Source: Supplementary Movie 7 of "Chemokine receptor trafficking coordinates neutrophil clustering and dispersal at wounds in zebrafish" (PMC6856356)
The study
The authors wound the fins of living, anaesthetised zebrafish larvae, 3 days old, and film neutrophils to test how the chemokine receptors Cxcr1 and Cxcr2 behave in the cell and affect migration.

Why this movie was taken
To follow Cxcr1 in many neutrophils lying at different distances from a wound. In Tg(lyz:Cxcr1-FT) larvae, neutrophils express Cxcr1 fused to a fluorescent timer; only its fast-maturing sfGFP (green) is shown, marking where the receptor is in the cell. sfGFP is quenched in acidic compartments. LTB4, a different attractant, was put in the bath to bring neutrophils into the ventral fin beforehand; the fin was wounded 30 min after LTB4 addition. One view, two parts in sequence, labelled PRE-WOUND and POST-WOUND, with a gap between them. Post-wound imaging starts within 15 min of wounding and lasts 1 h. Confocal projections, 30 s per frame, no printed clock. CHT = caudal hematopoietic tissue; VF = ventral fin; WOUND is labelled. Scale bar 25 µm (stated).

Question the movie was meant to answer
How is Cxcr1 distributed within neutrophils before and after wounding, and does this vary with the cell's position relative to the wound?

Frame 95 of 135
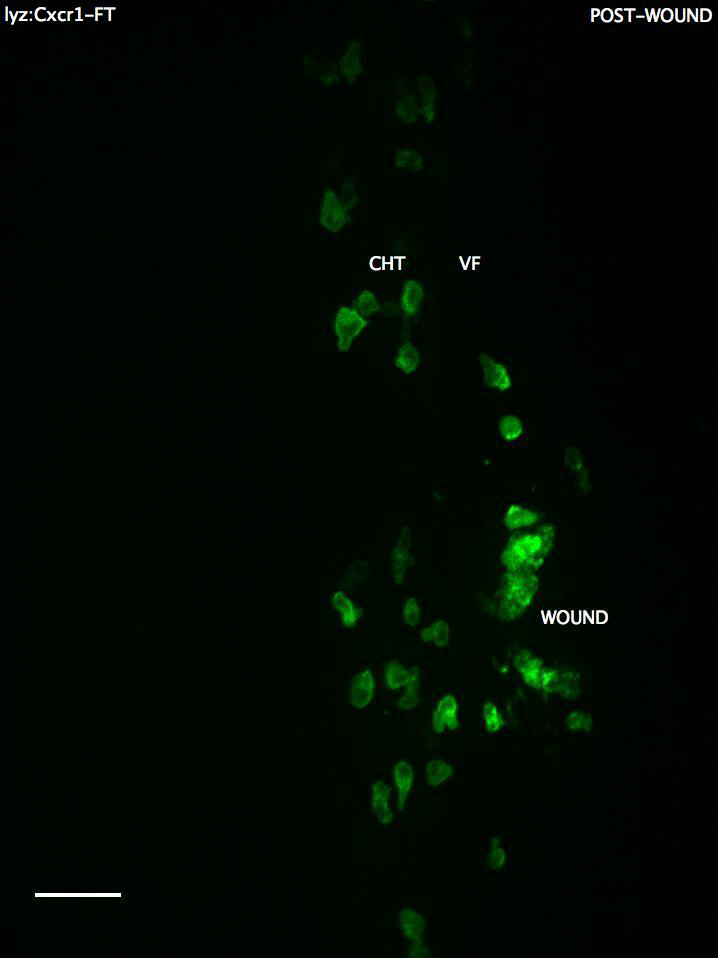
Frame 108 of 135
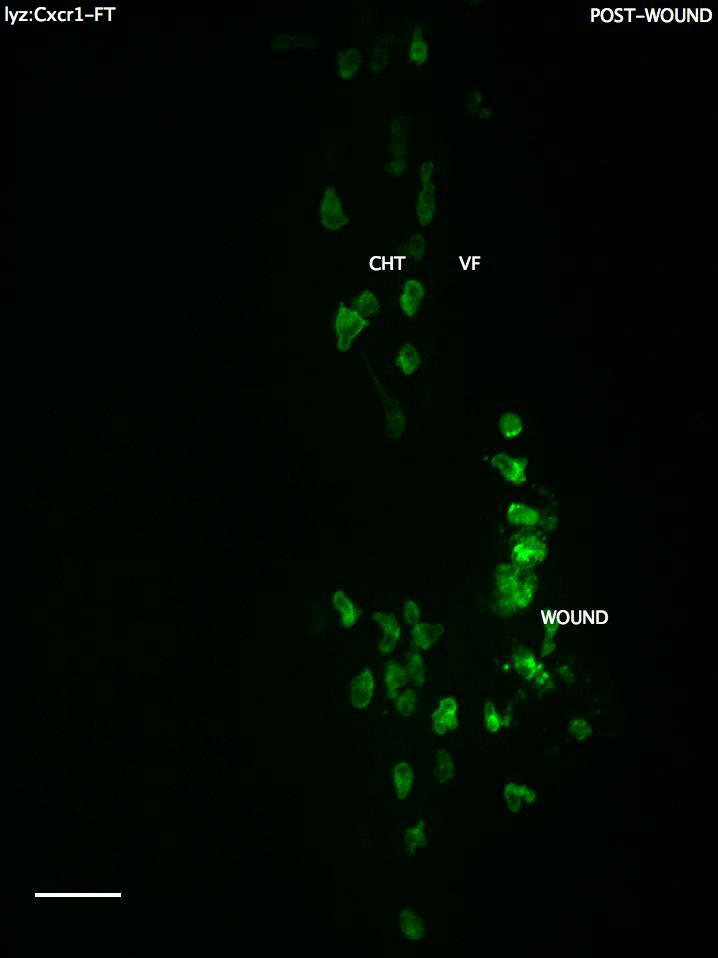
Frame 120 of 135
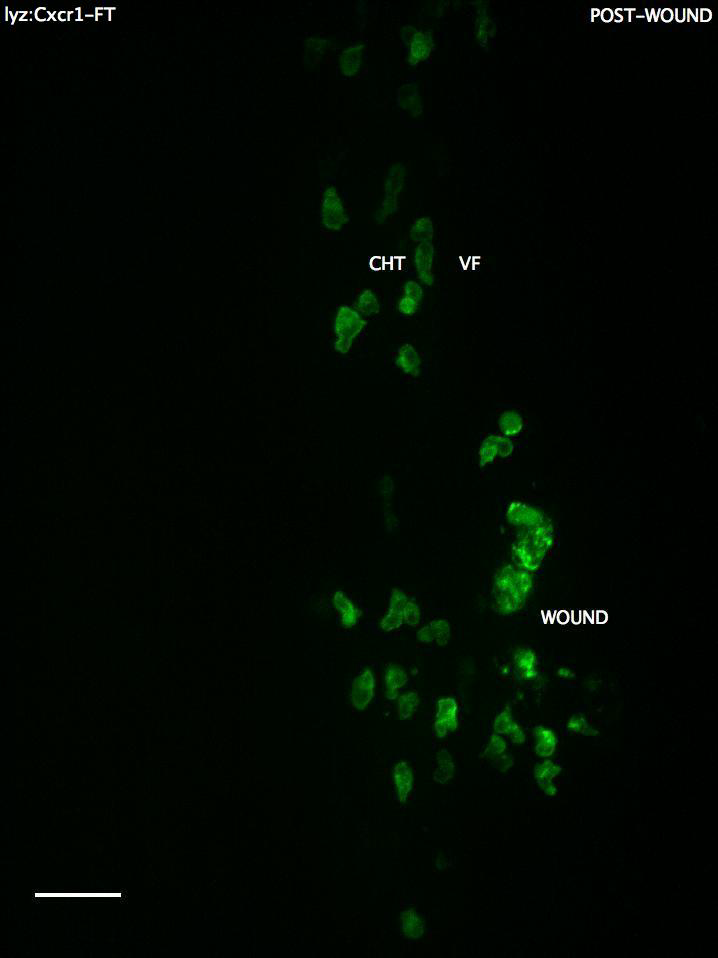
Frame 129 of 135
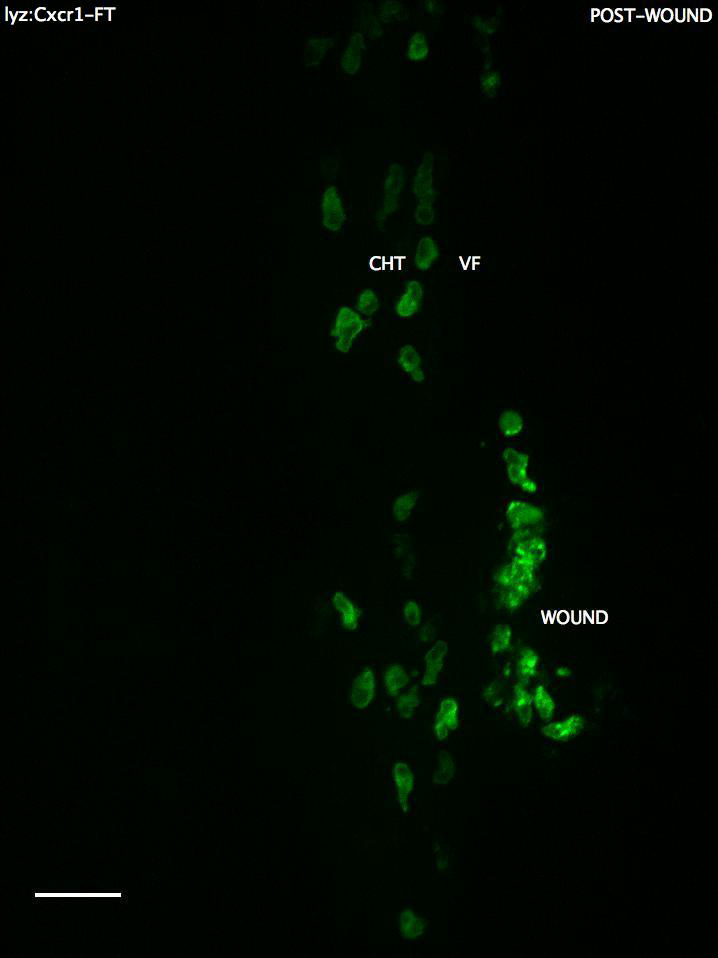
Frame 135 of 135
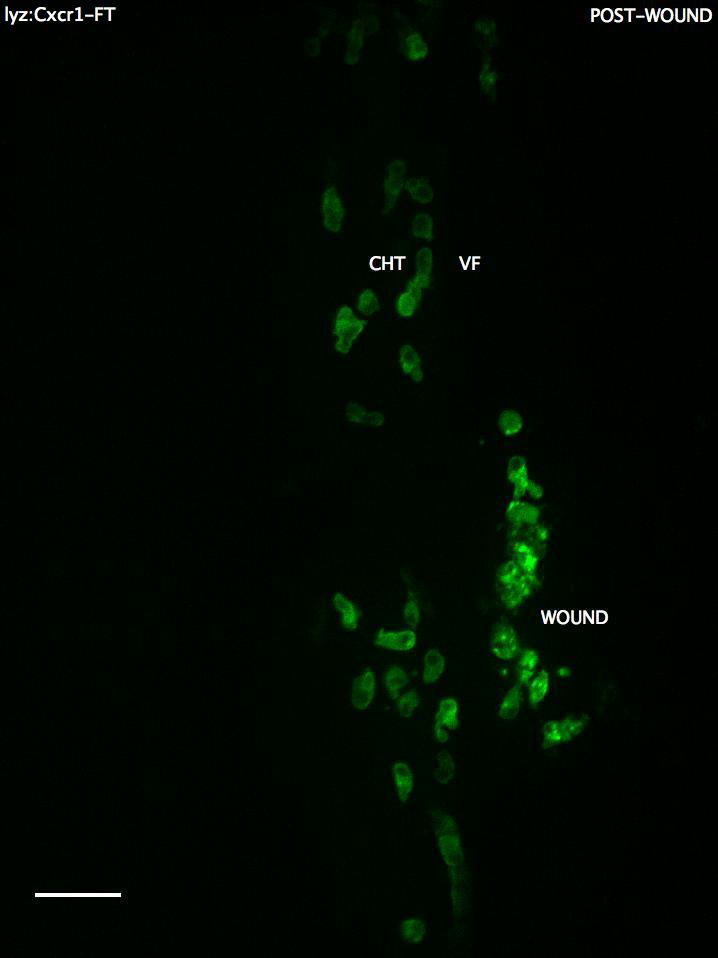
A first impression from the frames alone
Sharp boundary of Cxcr1 state: a cell lingers just outside the spotted column with its outline largely intact. Seen: the last fin neutrophil to arrive spends about 13 min within a few cell lengths of the column. It turns back to the round cell, leaves again and finally touches the column with a forked front, and keeps recognisable rim or ring signal through most of this (clearest in frames 119-123 and 135). The column beside it is coarse and spotted throughout. Established: ligand-driven receptor endocytosis usually takes minutes. Inference: effective Cxcl8 may drop steeply just outside the cluster, perhaps because it is bound to matrix or consumed by clustered cells. Alternatively, internalisation may need contact or prolonged exposure, or this cell may be less sensitive. Its hesitation could mean that a cue driving approach is separate from the one removing Cxcr1.

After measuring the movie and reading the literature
Late neutrophil dawdles beside cluster; no consistent receptor edge
One late neutrophil really does wander for about 17 minutes within 13 micrometres of the wound cluster with part of its receptor rim still visible, but among five neutrophils arriving by the same route only two lose rim signal on reaching the cluster, so a sharp receptor boundary is not shown.

A neutrophil arriving late at a fin wound was said to linger just outside a cluster of cells that have internalised Cxcr1, while keeping its own receptor outline. A steep chemokine edge was proposed.

No test of cause is possible here: there is no membrane marker, z-stack, ligand reporter or matched knockdown. The test that could be run, whether other arrivals change at the same place, gave a split result. Of four cells measurable within 4 µm of the column, rim signal fell in two, stayed flat in one and rose in one. A fifth was not measurable at contact.

The lingering itself is real. The cell runs in at 6.7 µm/min, then spends its last 34 frames, 17 minutes, within 13 µm of the column, retreating once to the round cell before touching. Its rim-to-core ratio is 0.87 when far, 0.76-0.81 while lingering, like cells in the hematopoietic tissue (0.76), and 0.52 in the last five frames, like cells at the lower wound (0.58). An earlier cell also sits 5-12 µm away for 15 minutes at 0.79 and falls to 0.57 at contact, though over only two frames and after being stationary. These two cells favour a short-range step, and the focal trend survives correction for cell shape (0.48) but weakens to 0.23 when time is held constant.

Against a step, a third cell is low (mostly 0.54-0.67) 17-36 µm out and rises to 0.77 on arrival; a dim cell stays near 0.63. The focal cell itself scored 0.76-0.90 in five frames under 4 µm before its final fall. Its immediate neighbour is not a spotted cell but a smooth cap, with spotted material behind. Spot counts and contrast separate the cells poorly, and the apparent ring may include the nucleus.

The source paper shows graded Cxcr1 internalisation over 200 µm (Fig. 2f) using 50 µm bins and 15-45 min data, which can neither show nor exclude a step of a few micrometres. Its Fig. 2b and Supplementary Fig. 1b show unclustered wound cells with high contrast (few cells), against a contact requirement. Slowing and turning in wound gradients is published.

Conclusion: an ordinary meander with variable, partial receptor loss is the likeliest reading. A sharp boundary is not shown, though five arrivals in one larva cannot exclude one. Edge, contact and separate-cue explanations are untested.

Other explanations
(a) Short-range step in available Cxcl8a at the cluster: about 12%, raised after tracking A. For: 2 of 4 cells fall within 4 µm. Against: 1 of 4 rises and 1 is flat; A's fall is two frames and A was stationary before; the focal cell at under 4 µm before frame 131 still had 0.76-0.90 (5 frames). Fig. 2f is graded but its 50 µm bins cannot test this. Matrix binding or consumption is untested.
(b) Contact needed for internalisation: about 4%. For: A and focal change on contact. Against: unclustered wound cells have contrast at least as high as clusters in Fig. 2b (about 3.3 against 3.8, n=3 each) and Supplementary Fig. 1b (about 1.05 against 0.59, n=2 and 1). Fig. 1c cells are spotted in transit. The cap stays smooth while in contact, but may be unhealthy.
(c) This cell is less sensitive: about 14%, not excludable; wide spread in Fig. 2d.
(d) Projection effects (nuclear hole, overlapping cells) as whole explanation: about 5%. The metric scores the smooth round cell 0.80, but focal shape covariates did not remove the gap relation.
(e) Separate cues for approach and for Cxcr1 loss: untested. LTB4, Cxcr2/Cxcl8b and intrinsic turning all remain open.

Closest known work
NEAREST: PMC6856356 (source, opened): same reporter, apparently same larva; graded Cxcr1 internalisation over 200 µm. Left as new: only the single-cell description, two of five arrivals holding rim signal for about 14-15 min within 13 µm of the cluster. 
PMC9225946 (opened, passages): neutrophils slow and turn before running up a wound gradient, 2-4 min on first exposure; similar behaviour, shorter, no Cxcr1 imaging in the passages seen. 
PMC8298094 (opened, passages): swarms form around a rounded non-motile pioneer; resembles the round and cap cells, receptor state not imaged. 
PMC7372224 (opened, passages): calcium/LTB4 signalling in zebrafish clusters, a possible separate approach cue; no receptor boundary in the passages seen. 
PMC5717344 (abstract in search only, not opened): heparin-bound CXCL8 is impaired for CXCR1/2 activation; relevant to the matrix idea.

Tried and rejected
My first version relied on cell C as the counterexample and omitted cell A, which repeats the focal pattern; corrected with a check. Spot counts and contrast as evidence that the focal cell was already wound-like: withdrawn, since CHT spots are 1.03 and contrast barely changes from far to near. Shape as the explanation of the focal trend: tested, not supported. Rim recovery on retreat as reversible trafficking: not claimed (0.76 to 0.81, mask cut at the round cell). The backward track of B in a check jumped onto A at frame 69 and is discarded; B was remeasured in a check. C's gap differs slightly between checks because the column mask differs. Scale error: rejected. Movie 4 single-versus-cluster test: too few clusters. Scripts in checks failed.

